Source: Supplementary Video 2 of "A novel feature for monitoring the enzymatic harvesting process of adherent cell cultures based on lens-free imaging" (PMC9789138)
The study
The authors grow human periosteum-derived mesenchymal stem cells from seven donors in 6-well plates, add the harvesting enzyme solution TrypLE, and film the cultures with a lens-free microscope inside a 37 °C incubator. They develop software that classes cell regions as attached or detached.

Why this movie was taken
It is a visual check of the software on one culture: donor 1, 7 days in culture, undiluted TrypLE. No fluorescent marker is used. Three panels show the same field. Left: reconstructed phase image (comparable to phase contrast). Middle: reconstructed intensity image (comparable to bright field), whose bright regions the software uses to call detachment. Right: phase image overlaid with the software's masks, blue for regions classed as attached and green for detached. Images were taken every 20 s for 20 min; reference images were taken before TrypLE was added. No clock or scale bar is shown.

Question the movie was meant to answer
How do the cells respond to the enzyme over time, and do the software's blue and green masks agree with what is seen in the phase image?

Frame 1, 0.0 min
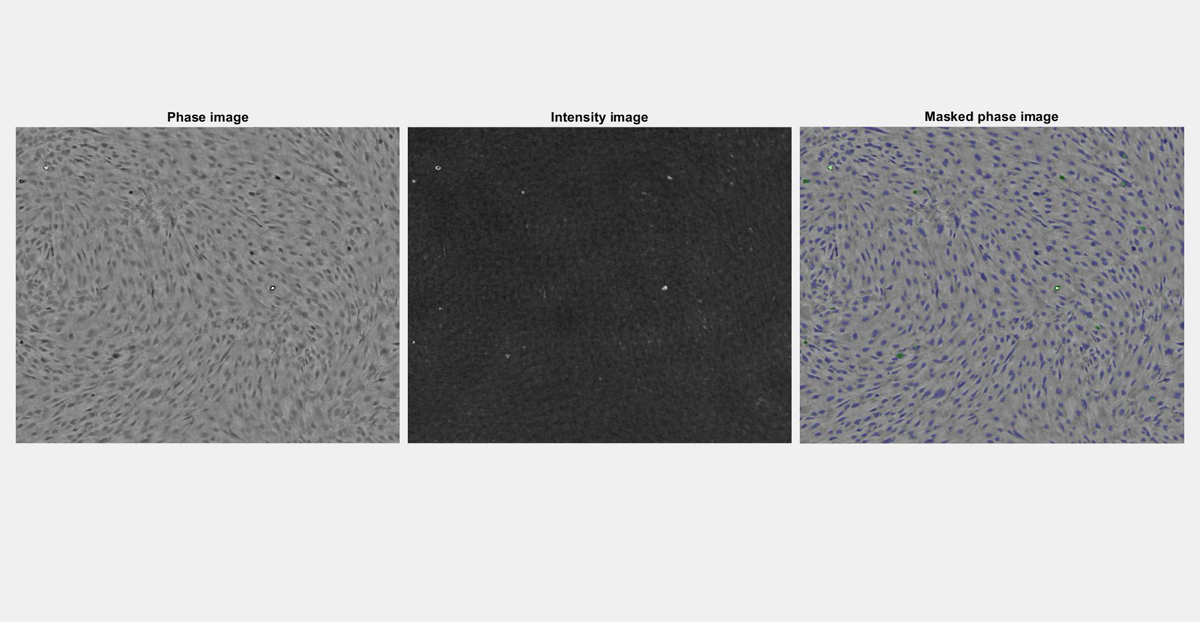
These periosteum-derived mesenchymal stem cells are still spread and anchored, forming a near-confluent sheet after seven days of growth. The phase image shows spindle-shaped cells lying side by side in curving streams, the alignment that crowded, elongated fibroblast-like cells commonly adopt. In such cells, integrins grip matrix proteins on the plastic, while actin-myosin bundles pull against those grips, so each cell is held flat under tension.

The experiment cuts the grip. TrypLE is a trypsin-like protease, usually supplied with a calcium- and magnesium-binding chelator, that digests matrix and exposed adhesion proteins and so also weakens cell-cell contacts. With its anchors lost, a cell's own contractility should pull it toward a sphere, which bends light more strongly than a flat cell; that is why brightness in the intensity image can stand in for detachment.

Little rounding is visible yet: the intensity image is almost uniformly dark, and the attached mask marks nearly all cell bodies, mainly their thick centres rather than their thin extensions. The few bright spots, some carrying the detached mask, are probably dividing, dying or loosely held cells, or debris. The frame alone cannot tell whether enzyme is already present, but it gives the baseline.

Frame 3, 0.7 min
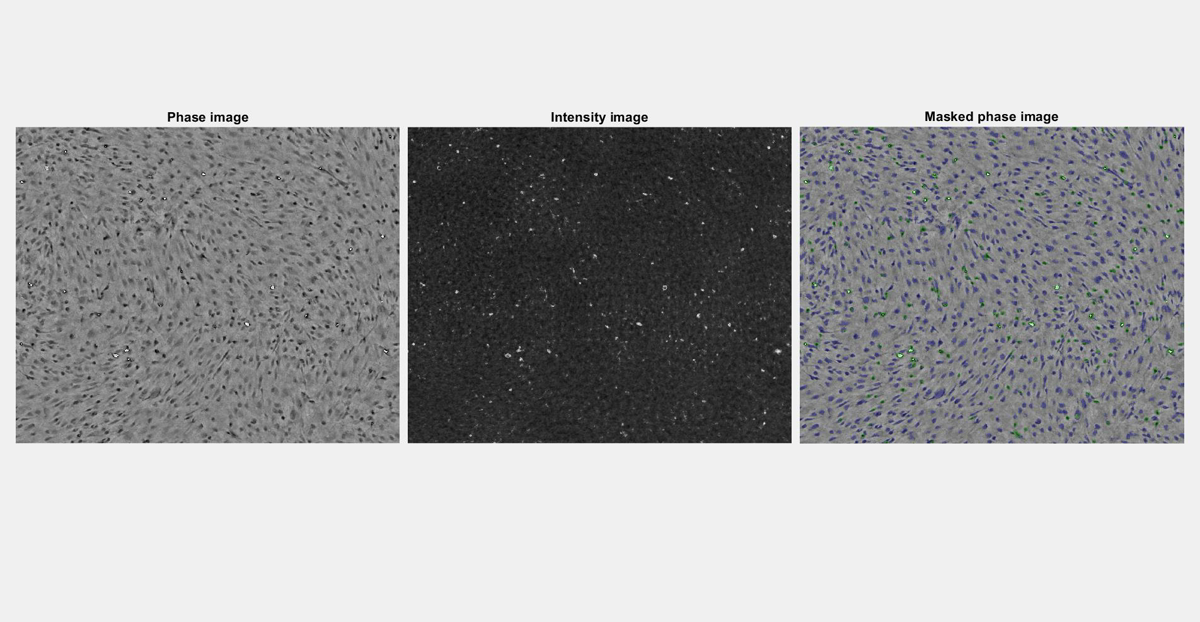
The cells have begun to lose their grip, and they do so individually. After two nearly identical frames, many cell bodies across the sheet turn smaller, darker and more compact in phase, and scattered bright points appear in the intensity image. The streams keep their pattern and most cells remain elongated, so the sheet is loosening cell by cell rather than peeling from an edge. Probably chelation and proteolysis have weakened the adhesions enough for existing actomyosin tension to pull cell bodies inward, first in cells with the fewest or weakest anchors.

The abrupt change suggests that the first two frames are the pre-enzyme references and this is the first with TrypLE. Handling time may be hidden in that step, so the speed is uncertain, and rinsing or loosened debris could account for some bright points.

The detached mask now marks many compact bodies, but most cells stay classed as attached. For now it probably reports early rounding more than complete release.

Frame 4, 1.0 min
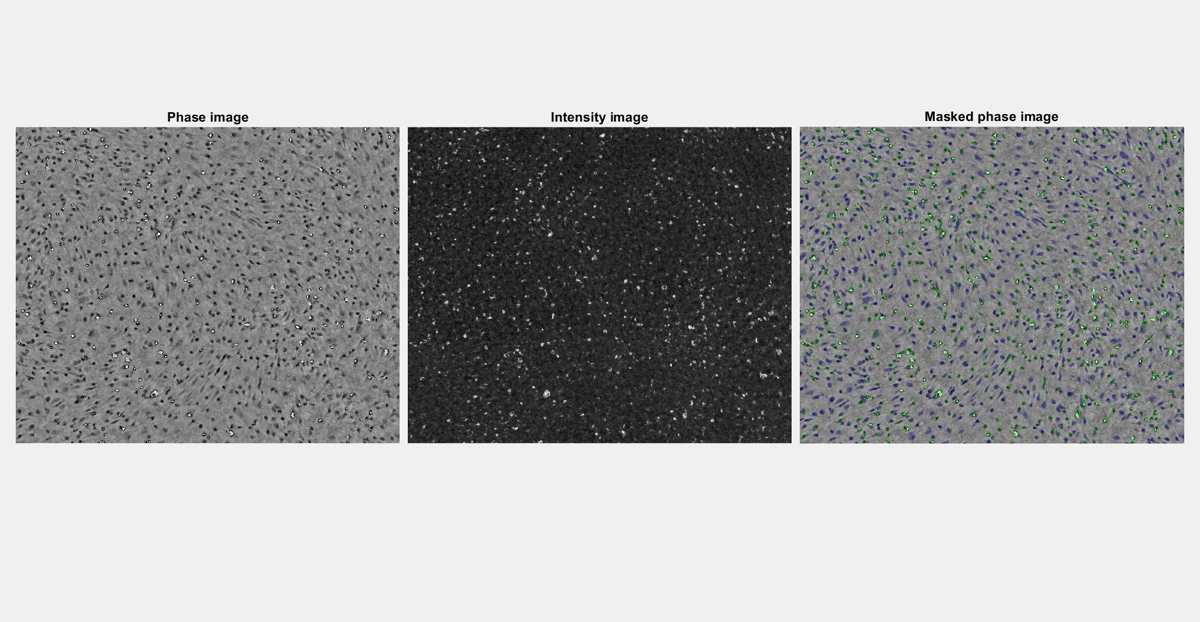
Rounding has spread from a minority of cells to a large share of the sheet within about 20 seconds. Across the whole field, cell bodies shrink into dark, compact dots, some now with a bright centre in phase, while bright points multiply in the intensity image and the detached share of the masked area rises from about 13% to 43%. This continued rise, matching compact cell bodies, makes rinsing or loose debris a weaker explanation than enzyme action.

The speed suggests a threshold: once enough anchors are cut, the remaining ones share more load and fail in quick succession. Stored actomyosin tension probably starts the recoil, but the cell may add to it: in HeLa cells loosened by another protease mix, rounding needs ROCK activity, and partial adhesion loss is thought to raise cortical contractility, which strips further adhesions (PMC10165398). Elongated cells still lie among rounded ones and preserve traces of the streams, probably because adhesion strength and local enzyme access differ from cell to cell.

The detached mask expands with the brightening cells, and the attached mask remains on many elongated ones, so the software broadly follows the change. Rounded cells largely keep the sheet's spacing, so many may still be tethered by thin retraction fibres too fine to resolve here.

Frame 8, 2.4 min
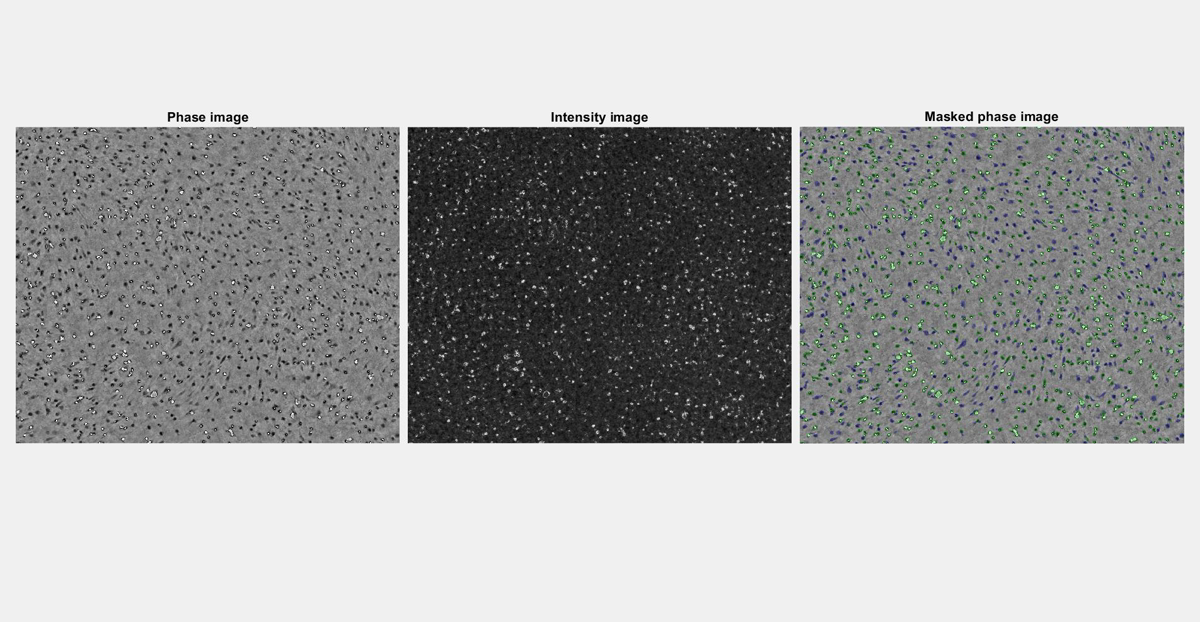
Rounding has become the majority state, and the burst is ending. Most of the new bright points appear within the first 20 to 40 seconds of this interval; after about 2.0 minutes the intensity pattern and the detached share, a little over 70% of the masked area, stop rising. Most cells in phase are now dark, compact bodies, about a quarter of them with a bright centre, and the spindle streams survive only as scattered remnants.

The dark bodies have shortened, but probably few are yet tall spheres: a bright centre is expected where a body is thick enough to bend light strongly. Rounding therefore seems to have two steps, a fast retraction most cells have made and a further change that only some have reached.

The slowdown probably means the easily released cells have already recoiled, leaving others held by more or better-protected adhesions. The solution is undiluted and fresh, which makes early enzyme shortage unlikely, though the frames do not measure it.

Many rounded cells stay in place, so they have lost their spread shape without visibly floating away. They may be held by residual tethers, or simply resting on the plastic in still liquid. The detached mask now dominates, but many short, compact bodies are still marked attached, so shrinkage precedes the brightening the software detects.

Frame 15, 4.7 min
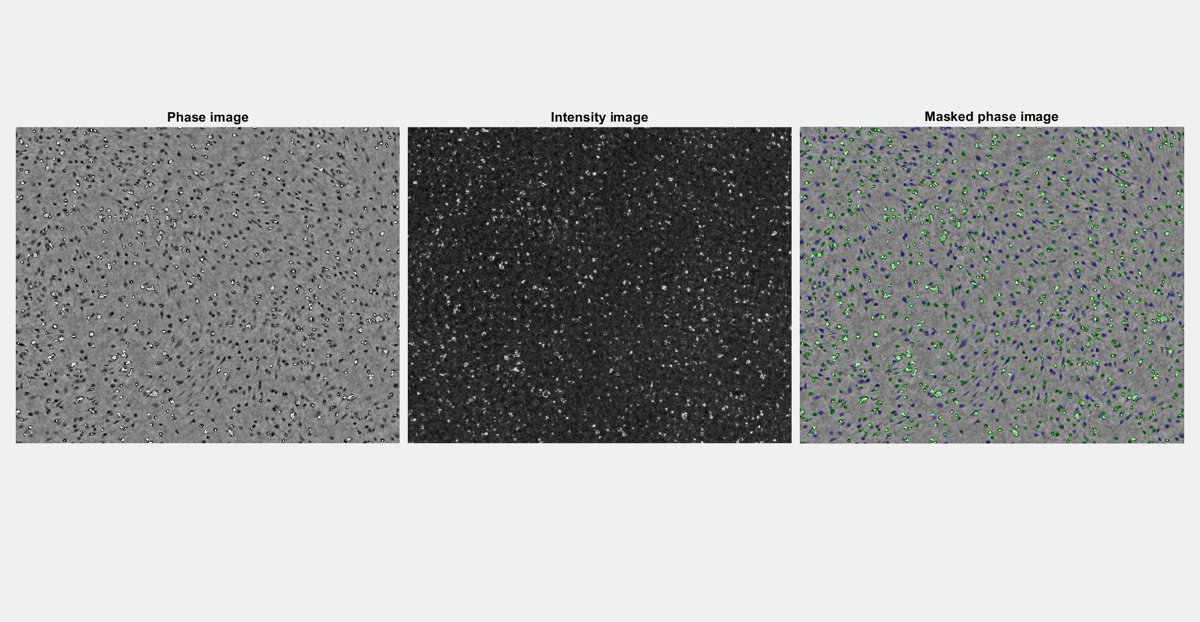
The culture has stalled and even slipped back a little: between 2.4 and 4.7 minutes the attached area grows by about a quarter, and the detached share falls from about 73% to 68%. Roughly twice as many cells switch from detached to attached as the other way. Most of these keep their size and shape and only dim in the intensity image, so much of the reversal is cells hovering near the software's threshold. A few half-rounded cells do lose a bright centre and look slightly more drawn out, which could be partial relaxation back onto the plastic after the first contraction, or a small change in how the body sits relative to the reconstruction plane.

Meanwhile the bright points hold almost the same number and pattern, and elongated cells persist among the compact ones, some still aligned in short streams. This supports a mixed population in which weakly anchored cells recoiled early while others keep enough adhesions, or sit on matrix the protease reaches slowly enough, to bear their own tension. The stall alone cannot separate this from enzyme limitation.

The rounded cells hold their positions, so the detached mask does not show that cells have floated free. Tethers or simple resting on the plastic would look the same here.

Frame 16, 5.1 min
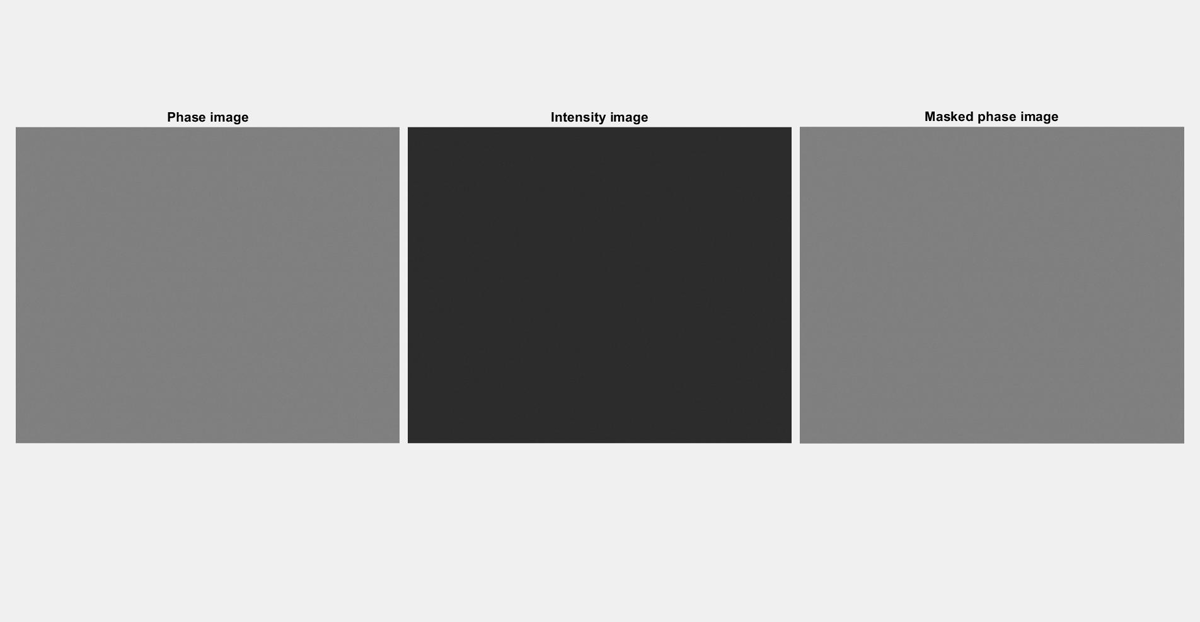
The state of the cells cannot be read at this moment, and the blank field should not be taken as mass release. Rounded and elongated cells vanish together from the phase image, and the fine background grain of the intensity image disappears with them. Enzyme action would not produce this: the resistant, still-anchored cells would have to round and leave within one or two imaging intervals, after minutes of near-plateau, and even bare plastic should keep background texture and some debris. Cells lifting out of focus would probably also leave blurred traces. A failed exposure or hologram reconstruction is the likelier cause.

Both masks are empty because the software has no cell contrast to classify, so this frame says nothing about attachment and should be left out of any detachment curve. The last readable state remains the mixed population of mostly rounded cells with a resistant elongated fraction. If those cells reappear in the same places, that would confirm they never left.

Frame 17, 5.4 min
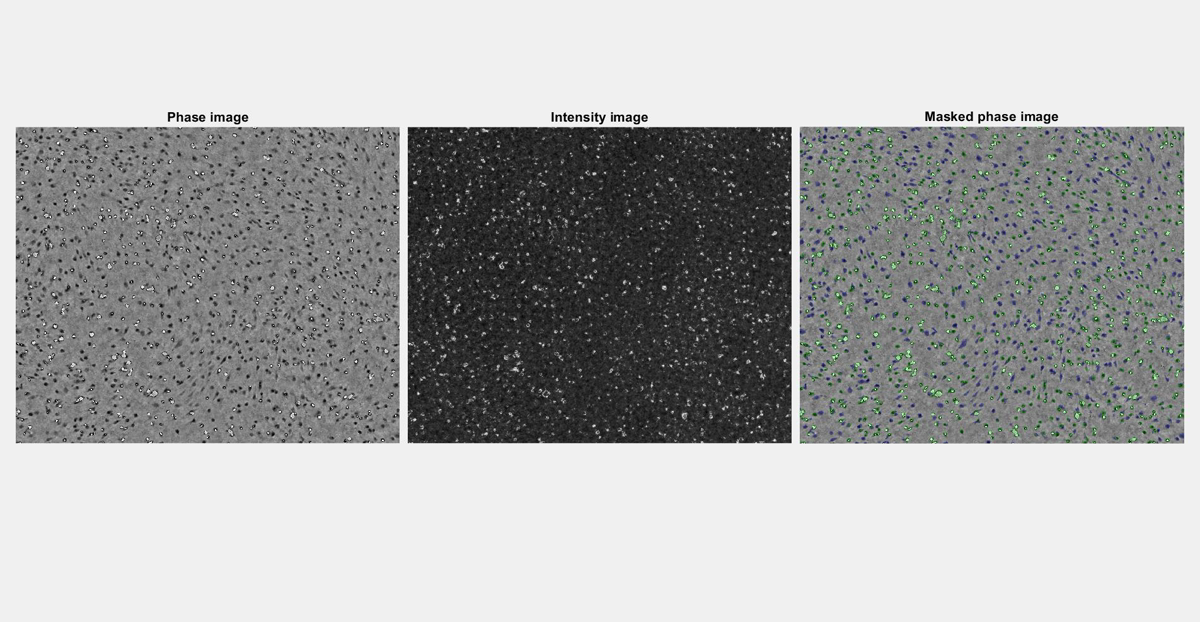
The cells never left: within one imaging interval the mixed population is back, with rounded cells spread across the field and elongated cells still aligned in short streams. This settles the blank frame as an imaging or reconstruction failure. Released mesenchymal cells typically need many minutes to resettle and spread, and would not rebuild aligned streams in about 20 seconds, least of all in active protease.

An anchored fraction therefore persists about five minutes into the recording. The attached mask covers flat spindles, but about as often dark bodies that have already shortened into compact dots; the detached mask covers the bright-centred cells and also many dark compact ones. The two classes barely differ in outline, so the software is separating cells mainly by how brightly they show in the intensity image, not by whether they are elongated, and its attached class includes partly retracted cells.

Attached cells neighbour one another only slightly more often than chance would give. Apart from the visible stream remnants, there is little evidence yet that neighbours share protection such as thicker matrix or remaining cell-cell contacts. Faint streaks in phase still follow the old streams, possibly thin extensions or leftover matrix.

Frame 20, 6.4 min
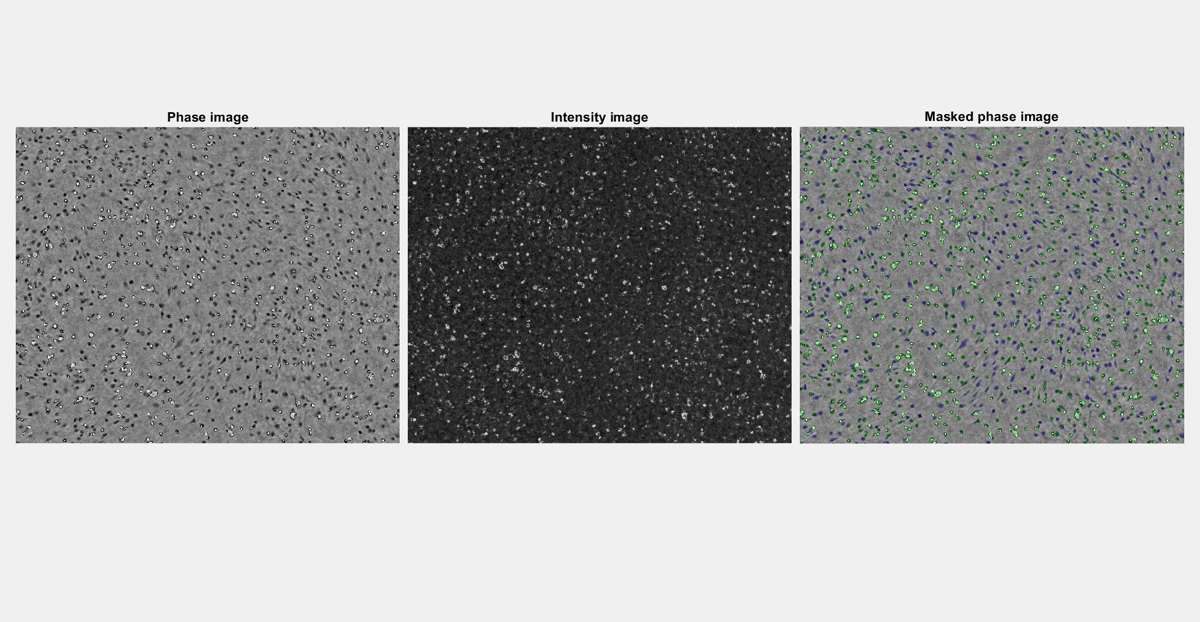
The culture moves only slowly, but the balance has begun to tip again: over this minute the attached area shrinks by nearly a tenth, a little in each frame, while the detached share edges up to about 71%. No wave of rounding occurs and no visible population leaves. The same clusters and rings recur in the intensity image, and spindles marked attached persist in the same stream remnants.

The remaining cells are therefore not failing in the rapid, collective way seen in the first minutes. Probably their partial retraction has relieved much of the actomyosin tension, so the remaining adhesions carry less load and must be digested further before they give way. Protected matrix would also slow them. Falling protease activity fits less well if the decline continues.

The rounded cells' stillness remains weak evidence for tethering, because a sphere of typical mesenchymal-cell size diffuses only a few micrometres in a minute and would barely shift in still liquid. The detached mask still means rounded and bright rather than proven free.

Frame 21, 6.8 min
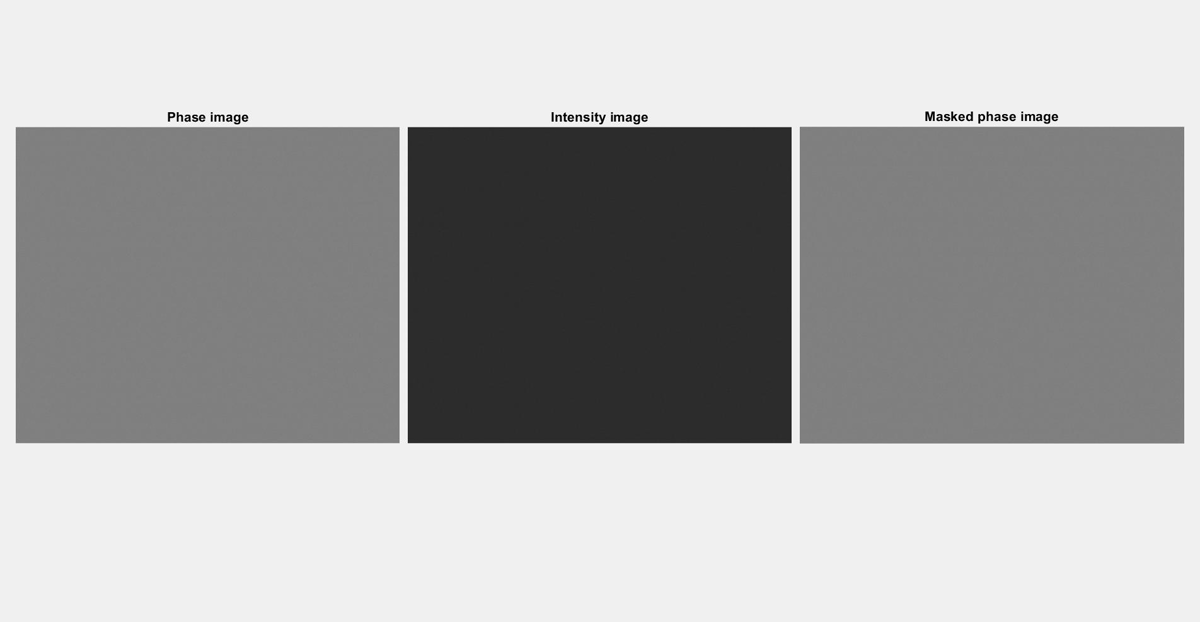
The cells are again unreadable, and nothing here suggests they have left the plastic. Rounded cells, resistant spindles and background grain all vanish together, exactly as in the blank frame at 5.1 minutes, after which the same mixed population returned. Because the culture was changing only slowly until the last readable frame, simultaneous release of both groups would require the resistant cells to lose their remaining adhesions all at once, and even free cells would still scatter light while suspended above the sensor. Another failed exposure or reconstruction is far more likely.

Both masks are empty for lack of cell contrast, so zero attached and zero detached area here is missing data, not a biological result. The best estimate remains mostly rounded cells with an anchored minority. Protease digestion presumably continues unseen, so any change in the next readable frame should be judged against 6.4 minutes.

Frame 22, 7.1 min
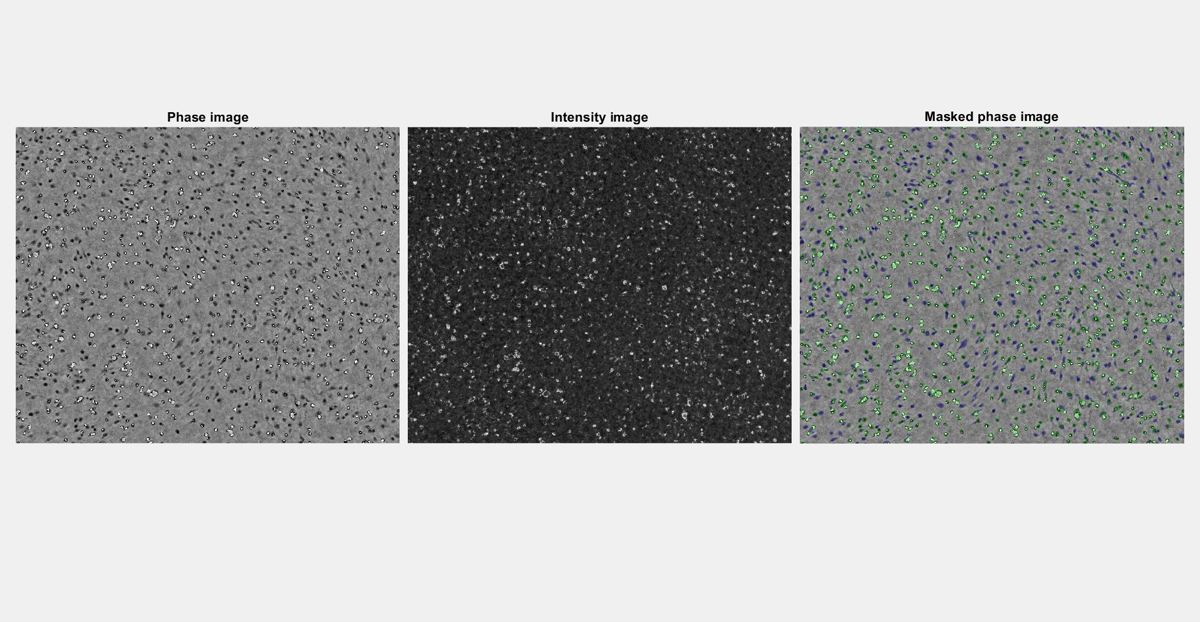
The culture is the same mixed population, slightly further along, so the second blank frame was also an imaging failure and not a release. Dark or bright-centred compact cells again cover the field, and spindles marked attached still lie in aligned stream remnants. Such order would not survive cells lifting off and settling again within 20 seconds. Against 6.4 minutes, the attached area is about 5% smaller and the detached area about 8% larger, while about a third of all cell bodies now have a bright centre. Most resistant cells have held on through the gap, but the slow conversion continued across it, with no new burst.

Some rounded cells sit in small clusters of touching bright rings. They may still share cell-cell contacts or matrix that the protease has not fully cut, though close neighbours in a crowded sheet would look similar when they round in place.

Cells loosened by enzyme commonly need tapping or fluid flow to come free. In a still well, rounding without dispersal is therefore expected, and the detached mask continues to follow rounding and brightening rather than proven release.

